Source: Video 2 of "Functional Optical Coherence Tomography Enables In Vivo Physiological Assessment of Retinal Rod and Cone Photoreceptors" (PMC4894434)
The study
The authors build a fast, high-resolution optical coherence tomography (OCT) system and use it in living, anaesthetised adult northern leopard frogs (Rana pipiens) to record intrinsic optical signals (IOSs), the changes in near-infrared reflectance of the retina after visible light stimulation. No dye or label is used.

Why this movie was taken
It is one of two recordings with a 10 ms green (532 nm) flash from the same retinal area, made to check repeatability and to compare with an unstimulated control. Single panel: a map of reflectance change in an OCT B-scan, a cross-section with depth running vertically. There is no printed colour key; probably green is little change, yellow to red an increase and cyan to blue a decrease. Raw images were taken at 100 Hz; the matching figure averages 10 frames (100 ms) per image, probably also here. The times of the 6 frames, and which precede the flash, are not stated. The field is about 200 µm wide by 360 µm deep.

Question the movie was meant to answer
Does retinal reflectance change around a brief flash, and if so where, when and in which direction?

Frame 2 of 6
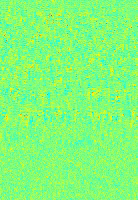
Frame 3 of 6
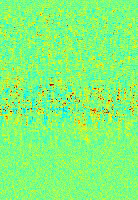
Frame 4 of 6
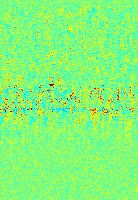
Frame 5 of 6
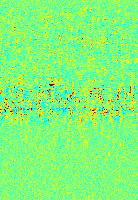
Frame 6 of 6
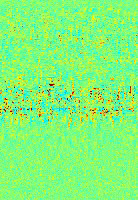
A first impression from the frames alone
Step to a mixed-sign outer-retinal mosaic that holds its spot-by-spot pattern and slowly strengthens. Seen: between frames 2 and 3 the outer retina goes from weak, mixed change to dense strong increases and decreases. Most spots keep their place and sign through frame 6, while extreme points and some streaks slowly increase. Established: outer segments can deform quickly after pigment activation, and slower water or protein changes can follow. Inference: there may be two components, a fast step that sets the mosaic and a slower gain on top. The slow part suggests continuing physiology, although continuing tissue drift could also produce it. No recovery is captured.

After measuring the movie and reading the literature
Flash-evoked outer-retina step, without uniform slow gain
After a brief flash, the frog's outer retina abruptly shows a lasting mosaic of brighter and darker infrared spots, but later change is gradual turnover of individual spots rather than a uniform strengthening, and its cause is not settled.

After a 10 ms green flash, the frog's outer retina changes its near-infrared appearance in one step. Between frames 2 and 3 the spread of reflectance change in the outer band more than doubles, from 0.079 to 0.170, while rows below the retina stay near 0.05. Increases and decreases are intermixed. The step occurs at frame 3 in 4 of 4 map movies. No unstimulated movie exists to open; the one control, in Fig 3, shows no step by eye.

What is seen in structure: in the two-image movie the outer-segment pattern changes (correlation 0.41) while the ellipsoid and pigment-epithelium bands stay similar (0.84). In the registered raw movie, whose flash is unmarked, outer-segment similarity to baseline falls from 0.95 to 0.60 with little change in mean brightness; inner retina falls less, 0.96 to 0.86. The natural reading, inferred and untested, is that small outer-segment deformation or scattering change rearranges speckle, making neighbours go up or down. A simulation gives similar spread, but does not identify the cause. The authors themselves propose displacement.

The claim that a fixed mosaic slowly gains strength does not hold. Signs are kept by 92-97% of strong pixels in 4 of 4 movies, and total spread rises 5-23%. Yet later increments are never aligned with the step pattern: 0 of 4 movies, correlations -0.28 to -0.03. Similarity to frame 3 falls to 0.57-0.81. About half the strong increases in the last frame of this movie were weak at frame 3. This is turnover. Stability may also be inflated by a shared baseline: in the raw movie unrelated speckle with that baseline still correlates 0.32.

Why the spots turn over is open. Drift is suggested by inner-retina growth of 29% and 47% in two movies, but this movie and s6 show only 5-6%. In the raw movie, post-flash patterns change more in outer segments (0.72) and pigment epithelium (0.62) than in inner retina (0.80), which favours light-driven change; yet outer-segment similarity to baseline is flat. Stimulated pixel counts exceed control, which also rises late.

The source paper already shows this: maps of this recording, growing activated-pixel counts, partial recovery, and fast and slow pixels. Rapid then slow deformation is known from phase OCT in other species. A hint of axial movement in one raw movie is depth-inconsistent. Figs 1, 2, 6 and 8 were not opened. A matched unstimulated series with phase would decide. The finding scores low.

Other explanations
1. Slow light-driven physiology with pixel-specific onset as main cause of the turnover (about 45%). For: single-pixel slow risers and Fig 7b rise; larger post-flash change in OS and RPE than in inner retina in s10; phase OCT in other species shows slow components. Against: Fig 3c amplitude falls from about 1.0 at 1 s to 0.4 at 4 s over 6 trials; OS similarity to baseline in s10 is flat after the step; no drift-matched control.
2. Fixed mosaic with multiplicative gain, the first reader's version (about 5%). For: total spread rises in 4 of 4; saturation could hide a little gain. Against: slope below 1 and non-positive increment correlation in 4 of 4.
3. Whole-eye motion makes the step (under 5%). For: s10 shows periodic motion and inner-layer change. Against: layer specificity in s8 and s10, no step in the one control figure.
4. Division by a common baseline inflates map stability (contributor). In s10 unrelated speckle sharing the baseline gives r 0.32; observed 0.84 falling to 0.60. Not tested in the map movies, which lack raw images.

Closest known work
Nearest: PMC4894434 (source, opened). Same recording, step, mixed signs, fast and slow pixels, persistence, and displacement as a cause of mixed signs. Left as new: only the test showing that the later growth is not aligned with the step pattern (0 of 4), a detail of analysis.
PMC12775420 (opened, passages): rapid rod outer-segment contraction, then slow change, after strong bleach; phase OCT, rodents and humans.
PMC11186825 (opened, passages): fast outer-segment and slow RPE/subretinal signals; phase OCT, rodents.
PMC11770343 (opened, passages): light-adapted human outer-segment shrinkage, longer time scale.
PMC6692410 (abstract only): decorrelated speckle in phase imaging.

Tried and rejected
Bulk shift between maps: none in main, but all maps share one fixed baseline, so this test is weak against tissue motion and does not exclude drift. Navy pixels as true large decreases: impossible on the printed scale. First s10 gating left late bins empty; per-bin gating replaced it. A band-wide axial shift in s10 broke up in finer rows. s8 as the same field as s10: r -0.16, so treated as separate, although the fields were not aligned first. Selecting strong pixels in one frame biases amplitude both ways, so amplitude changes of selected pixels are not used as evidence.

